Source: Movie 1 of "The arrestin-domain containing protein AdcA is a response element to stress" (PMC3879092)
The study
The authors expose the soil amoeba Dictyostelium discoideum to hyperosmotic and other stresses and ask whether AdcA, an adaptor protein of the endocytic pathway, is part of the cell's response. Most earlier osmotic stress work used starved cells; here the cells are growing (vegetative).

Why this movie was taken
It is part of the basic description of how growing cells of the parental strain KAx-3 respond to high osmolarity. Cells were left to adhere to a glass coverslip in nutritive medium, then given 200 mM sorbitol. The caption puts the addition at t = -30 s, so the first frame appears to be about 30 s after it; there is no clearly untreated period. Single panel, transmitted-light DIC, 63x objective, no fluorescent marker, so grey levels show relief and not any protein. One image every 10 s for about 9 min; the printed clock runs from 00:00:00 to 00:09:02. No scale bar is visible.

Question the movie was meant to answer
Do the shape, size, movement or attachment of growing cells change in sorbitol, and if so how and when?

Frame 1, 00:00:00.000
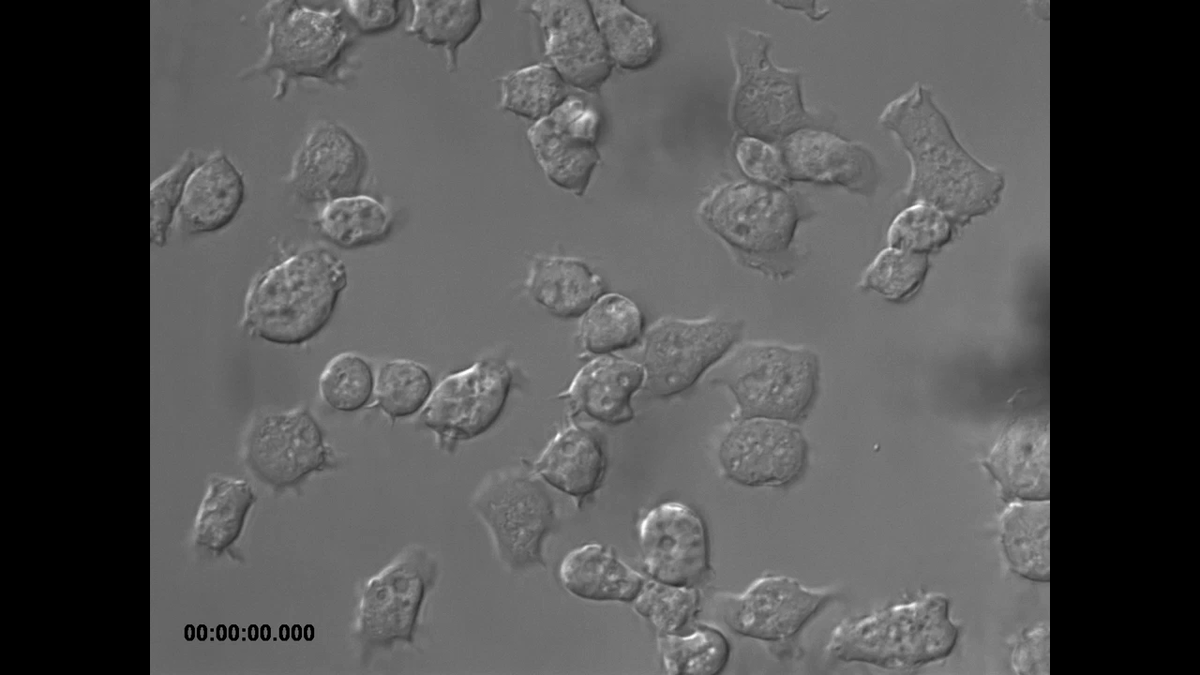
These are growing Dictyostelium amoebae, wall-less cells that crawl and feed by macropinocytosis. Actin polymerising under the membrane pushes out pseudopods, filopodia and drinking cups, while myosin II contracts the cortex and rear. Swallowed medium passes through endosomes, and contractile vacuoles, known from other work, expel water that enters by osmosis. Sorbitol at 200 mM reverses that gradient: water should leave through the plasma membrane, concentrating the cytoplasm and reducing volume, and the film asks whether shape, movement and grip on the glass change with it.

This frame is already about 30 s into the stress, so it is not a true resting state. Most cells still look attached and active: several are broadly spread, with low relief and thin lamellar margins, and many carry fine filopodia or spiky retraction fibres. Round vacuoles, which could be macropinosomes, endosomes or contractile vacuoles, still fill many cell bodies. Cell shape is mixed, as a few cells are compact and smooth-edged with steep relief, including two small round neighbours that may be recent daughters. Such rounding could be an early osmotic response, division or loose attachment; without an untreated frame I cannot separate these.

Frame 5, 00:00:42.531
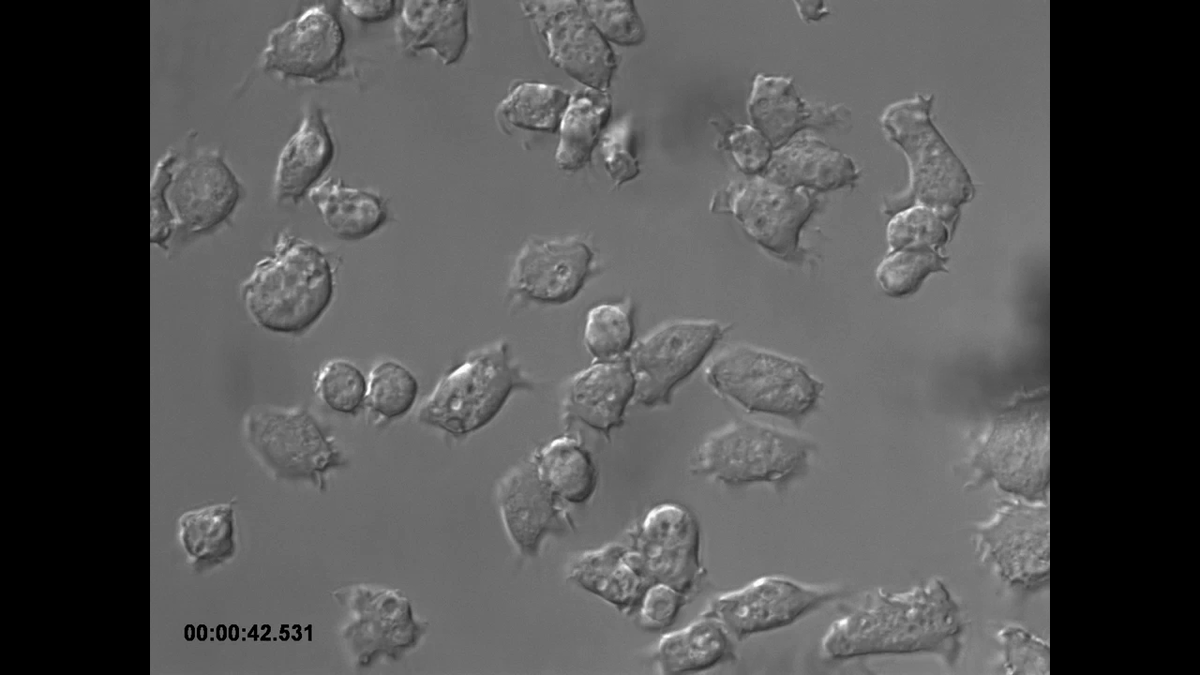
The amoebae are still crawling and remodelling about 70 s into sorbitol, but many are drawing in their margins. The large cell in the upper-right group pulls back its long extension, and a broad cell at upper left narrows step by step into a spindle with a pointed end. Two flat neighbours right of centre separate and become lens-shaped, with fine spikes that are probably retraction fibres still holding the glass. Water loss would reduce cell volume, while myosin II contraction could pull in the edges; DIC outlines cannot separate these, and ordinary crawling also reshapes cells.

The response is uneven: a cell near the left edge spreads wider, and the central cell leaves its neighbour yet stays flat. Contacts loosen in places, and a raised cell on the upper cluster moves off beside it. Round vacuoles are still common, and in the spread cell beside the small round pair a large one becomes distinct where the first frame showed mostly smaller ones; vacuoles may be fusing, or coming into focus as the cell thickens. The small round pair was already compact at the start, so its shape cannot tell whether sorbitol rounded it, but its left member now grows spiky.

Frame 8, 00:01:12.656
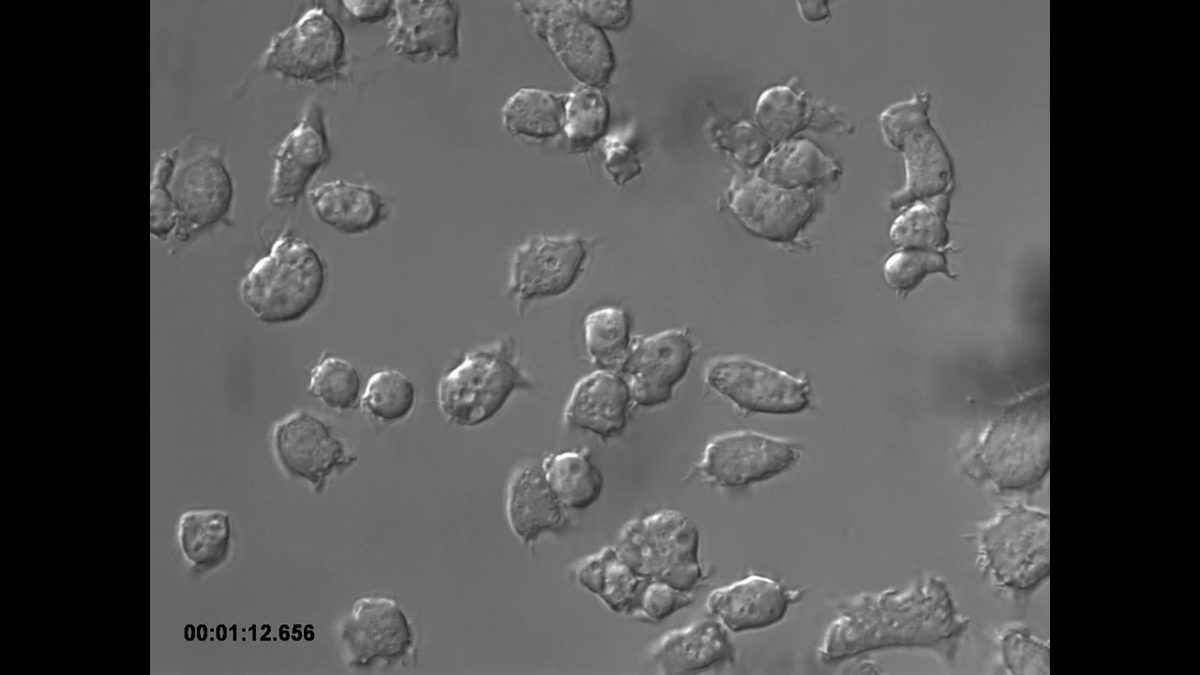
About 100 s into sorbitol, retraction is spreading through the population and now outweighs crawling: many amoebae pull in their ends roughly in place, with little sign of a new front pushing out. The right-hand cell of the central trio withdraws its pointed arm over successive 10 s steps, the spindle near the bottom shortens its long tail into an oval, and the ragged cell at lower left becomes compact and smoother. The top cell of the upper-right cluster rounds into steep relief, leaving thin strands beside it that are probably retraction fibres still stuck to the glass.

Lost adhesive area, with cortical tension no longer balanced by actin-driven protrusion, would explain this; water loss probably adds to it, but greater relief suggests some cells are getting taller, so a smaller outline alone does not measure volume. The large cells at the right edge and the ruffled cell at lower right remain spread, and one raised cell in the lower cluster flattens. In the cell beside the small round pair, two or three large round vacuoles are now distinct while its outline shrinks, so water leaving the cell has not emptied this compartment; small vacuoles may have fused into it, though focus could also change what is seen.

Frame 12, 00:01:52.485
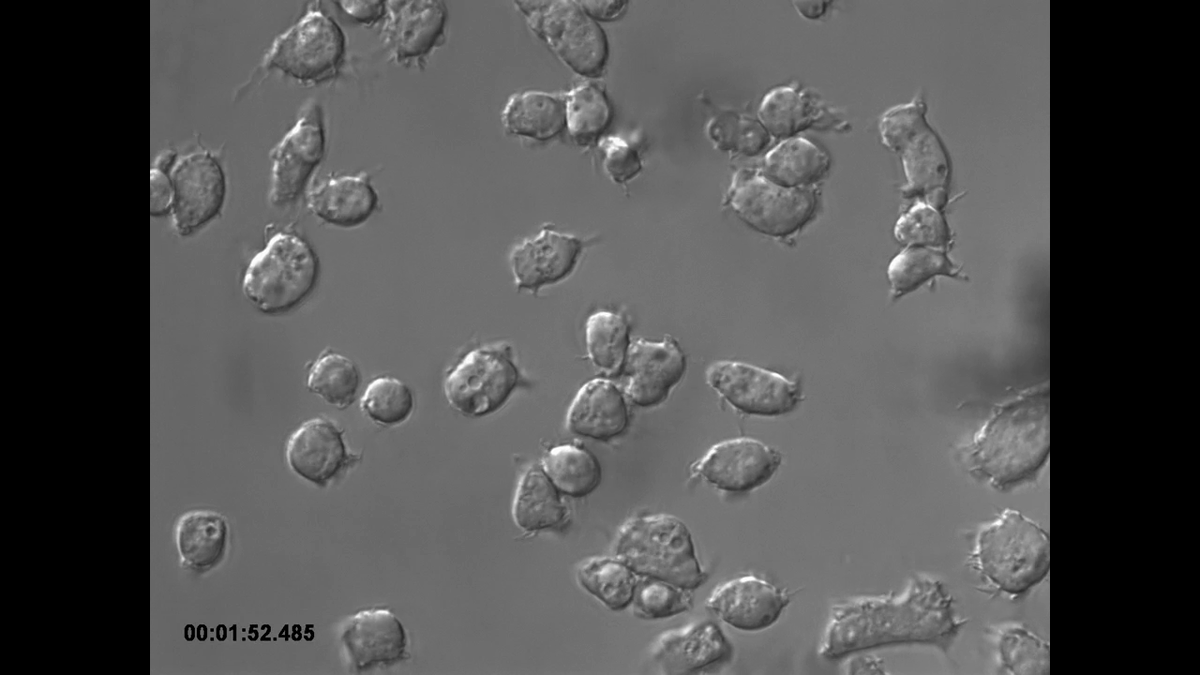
About 140 s into sorbitol, the amoebae keep drawing in, but more slowly and almost in place: they lose margin without crawling away, so protrusion still seems too weak to restore spread area. The ragged cell below the small round pair absorbs its lower point within about 30 s and becomes nearly circular, leaving one tuft. The left-edge cell that had spread now narrows, and the lower lens-shaped cell right of centre shortens.

The flat cell above the central trio shrinks between fixed corners, its edge bowing inward between spikes. That pattern suggests a cortex under tension, pinned at a few remaining adhesions, so attachment is reduced but not lost. Water loss could help by slackening the cell, which DIC cannot show.

Not every cell is shut down: the lowest cell of the right-hand column extends a pointed foot from its free side and its body broadens toward it, so some protrusion survives, and the ruffled cell at lower right stays spread. The small round pair, touching at the start, is now parting, with its members still compact and only a narrow gap between them. Large round vacuoles persist in the cell beside the pair.

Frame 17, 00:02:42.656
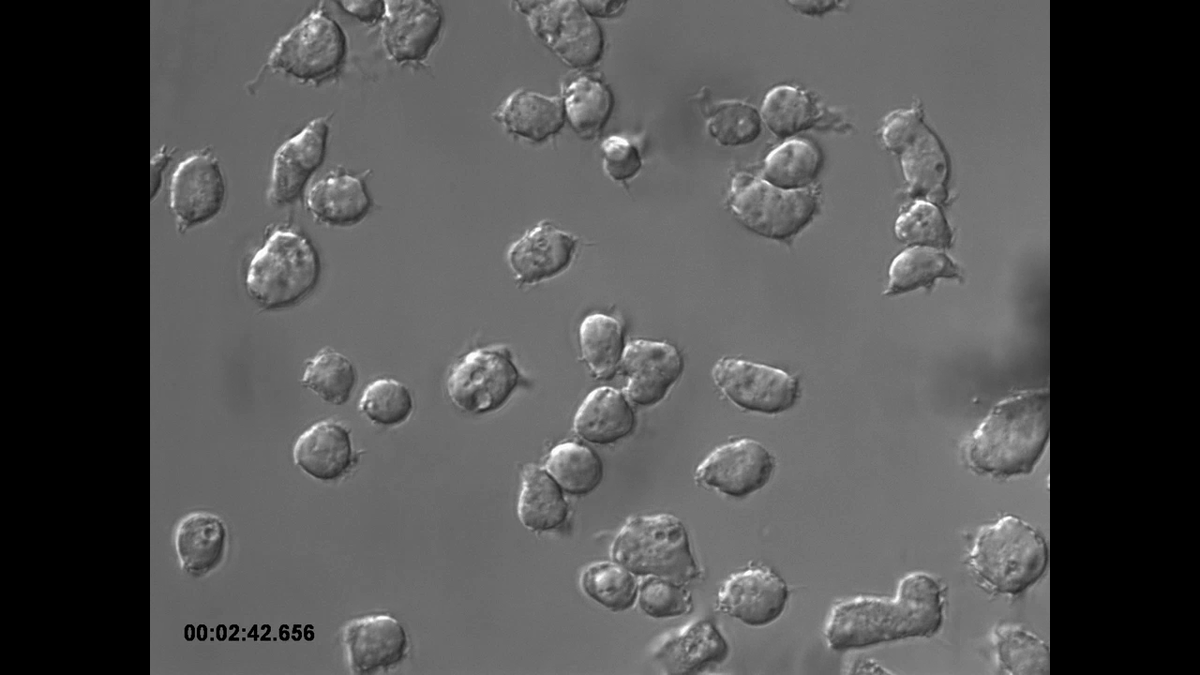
About 190 s into sorbitol, the amoebae have almost stopped travelling, and even the cells that had resisted are now losing their surface activity. The ruffled cell at lower right smooths its jagged margin over successive frames and ends as a blunt L with a rounded knob, so actin-driven ruffling has probably subsided there while the cell keeps much of its length. The large cell at the right edge also draws in its fringed border, and the lens-shaped pair loses most of its trailing spikes.

Rounding continues at a slower pace: the cell beside the lower cluster goes from oval to nearly circular, and the left-edge cell narrows as it parts from its neighbour. Short spikes remain on many cells and positions hardly shift, which suggests they still hold the glass. Stalled protrusion under continuing cortical tension fits this, with water loss probably contributing. Large vacuoles persist in the cell beside the round pair, while several clusters remain in contact.

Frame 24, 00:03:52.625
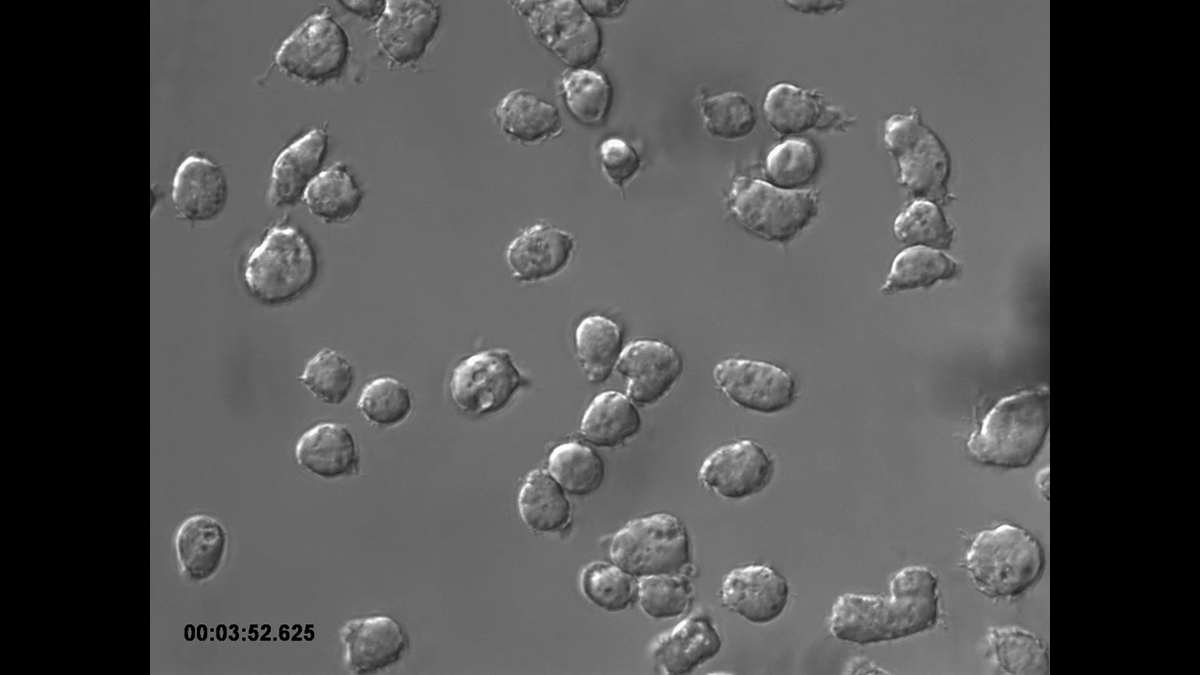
About 260 s into sorbitol, the amoebae have settled into near arrest: cell bodies keep their places, and what remains is a slow trimming of edges and contacts. The central cell loses its long filament and becomes a smoother oval, while the L-shaped cell shortens slightly without extending either arm. Weak protrusion against persistent cortical tension still explains this best, and the slowing suggests most of the shape change is over, though outlines cannot show whether water loss has also ended.

In the pair at upper centre, the flatter cell draws its side away from its raised neighbour until a clear gap opens, so shrinkage can break cell contacts. This is not universal: the rounded cell at upper left shifts against the spindle, and the lower clusters stay together. Short spikes and the small bright cell's single tail probably still anchor cells to the glass. Large vacuoles persist in the cell beside the round pair.

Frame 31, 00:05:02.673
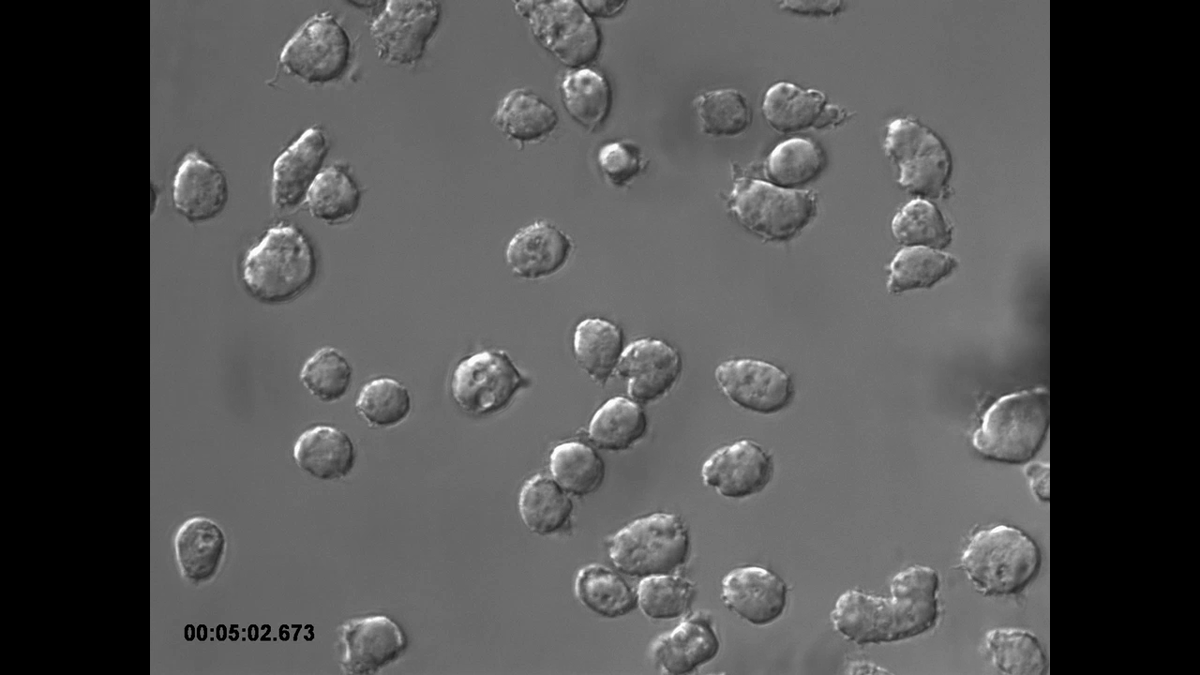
About 330 s into sorbitol, the amoebae remain nearly arrested, and most of the changes still visible are the loss of surface projections. The ragged cell above the small round cell at left absorbs its side spike, the cell below them loses its last tuft and becomes almost circular, and the rounded cell right of the lower cluster smooths much of its fringe. Cortical tension without new actin-driven protrusion still fits, and some of these spikes may be retraction fibres letting go of the glass.

The small bright cell draws in its long tail yet stays in place, so that tail was not its only anchor; grip on the underside, hidden in DIC, probably remains. The cortex is not completely frozen: the top cell of the upper-right cluster swells a smooth rounded bulge beside its retained strands, and the top cell of the right-hand column bends in along one side. The bulge could be a bleb or a fold of membrane that no longer fits the smaller cell. The round cell in the lower cluster flattens into an oval, and the middle cell of the central chain shifts slightly. None of this restores crawling. Large vacuoles persist beside the small round cells, and with most outlines steady there is no clear sign of recovery or respreading.

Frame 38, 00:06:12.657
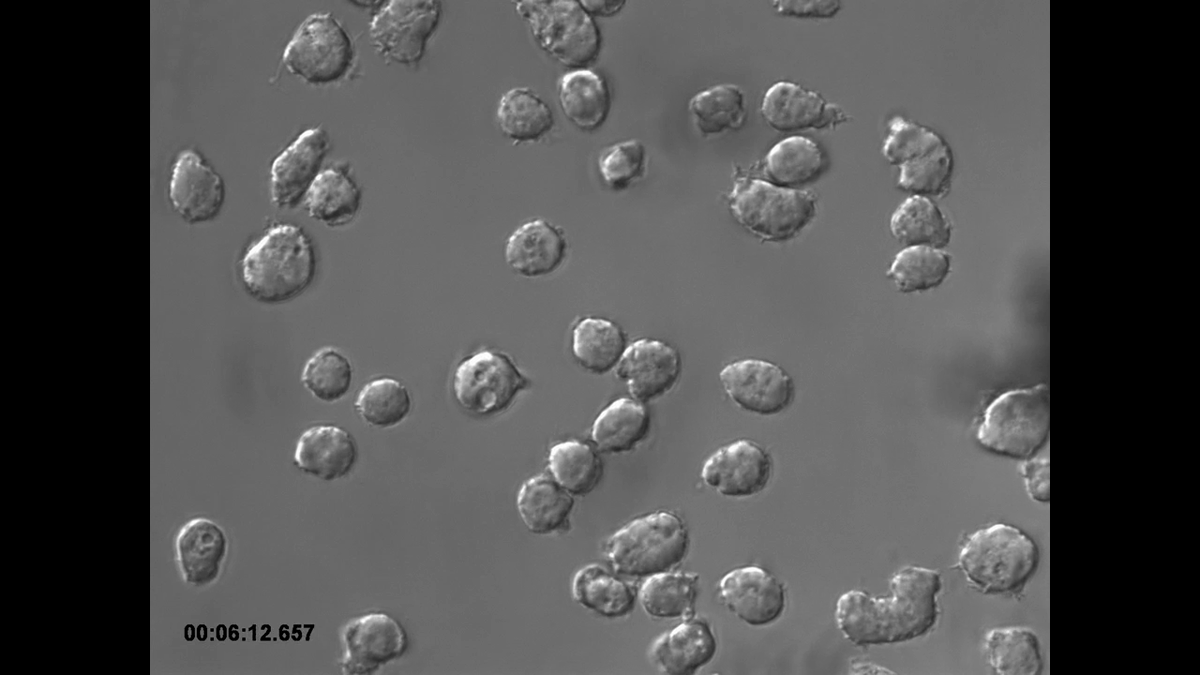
About 400 s into sorbitol, the amoebae remain almost stationary, and the last pointed ends are still being drawn into the cell bodies. The top cell of the central chain gradually absorbs its lower tip and rounds up, the lowest cell of the right-hand column pulls in its outer point, and the raised cell of the upper-centre pair loses its tapered end. Neighbours in the central chain stay in contact, so rounding alone does not separate them. Continuing cortical tension with little protrusion still fits.

The cortex is not uniformly passive, however. The top cell of the right-hand column deepens its side notch, while the cells near the lower-left corner and bottom edge each form a narrower lobe. Uneven myosin contraction could produce these folds, as could excess membrane buckling over a shrunken cell, or weak residual protrusion; DIC cannot distinguish them. None becomes a crawling front. Large vacuoles and short surface spikes persist, with no general respreading.

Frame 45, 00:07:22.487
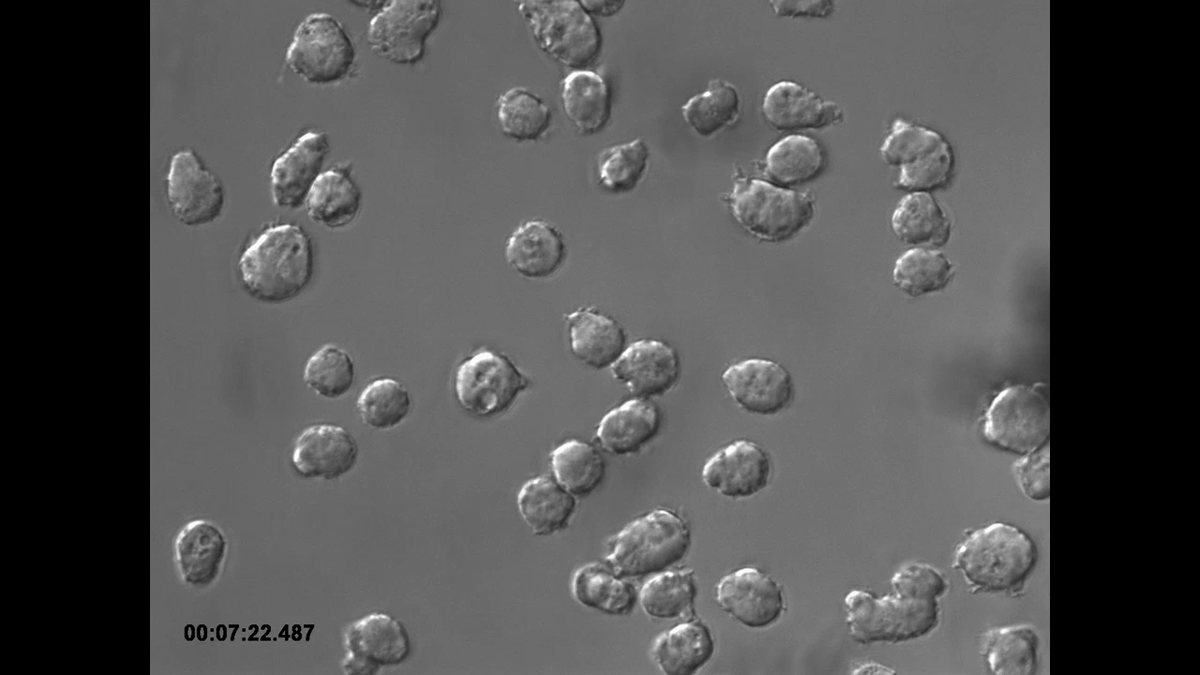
About 470 s into sorbitol, the amoebae remain in place, but some cortices are active again on a small scale. The top cell of the central chain puts out a tuft of fine spikes on its free side, and its body bulges slightly toward them. Spikes ahead of a bulging edge are probably new actin-based filopodia rather than retraction fibres left behind, so protrusion is weakened but not abolished. The small bright cell also draws out into a point.

Other cells fold more deeply. The L-shaped cell gains a clear neck below its upper arm and a small knob at its other end, and the bottom-edge cell's lobe becomes almost pinched off. Uneven cortical contraction, or bleb-like bulging, could shape these lobes; no split is seen. The middle cell of the central chain elongates and shifts away from the cell below, loosening that contact. Most outlines and the large vacuoles persist, so this is local activity, not general recovery or respreading.

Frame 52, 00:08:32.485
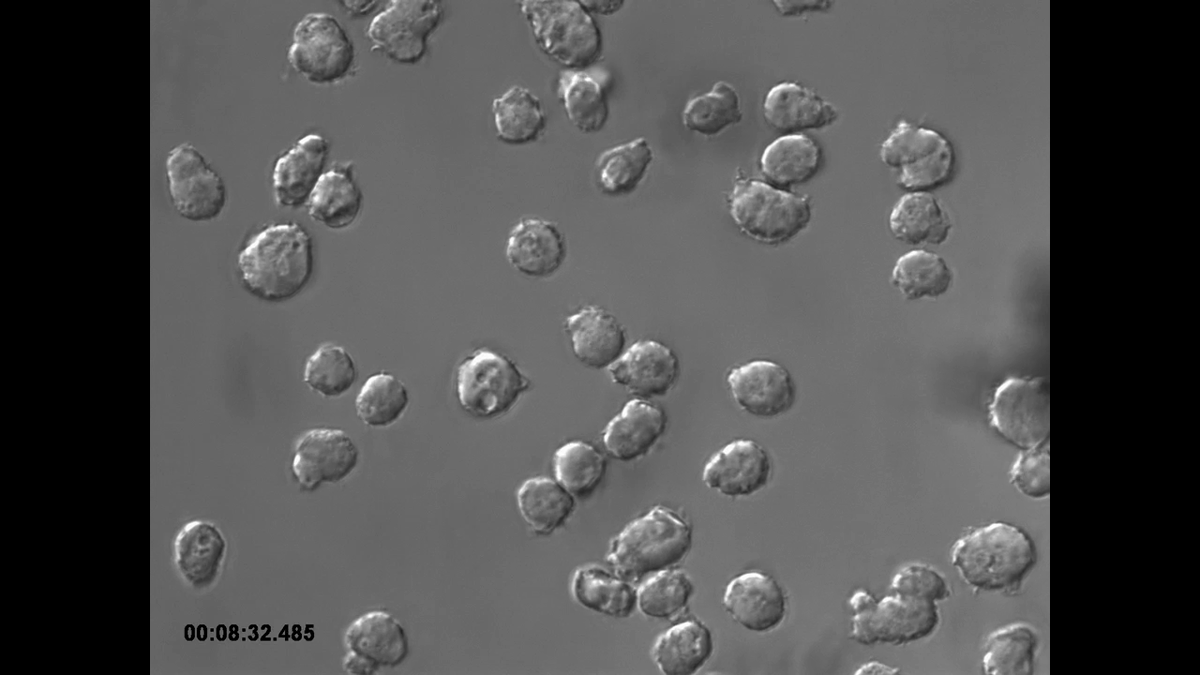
About 540 s into sorbitol, the amoebae are still rounded and nearly stationary, but more cortices are deforming locally. The left-edge cell develops a waist below its upper end, the spindle at upper left becomes notched, and the cell below the small round pair, once almost circular, pushes out a small lobe. The middle chain cell becomes two-lobed as it edges farther from its lower neighbour. The raised cell of the upper-centre pair gains a blurred bulge beside its neighbour, probably lying above the focal plane. These shapes build over tens of seconds and persist, which fits uneven cortical contraction or folding of excess membrane better than brief blebs. One exception is a small round knob on the side of the tilted cell left of the upper-right cluster, which swells and is gone within about a minute and could be a bleb; 10 s sampling could miss faster ones.

Other cells keep compacting: the cell right of the central chain blunts its point, and the smaller right-edge cell becomes rounder. No lobe becomes a crawling front, while short spikes and large vacuoles persist. Within this film the cells do not respread, but continued remodelling argues against a fully inert cortex.

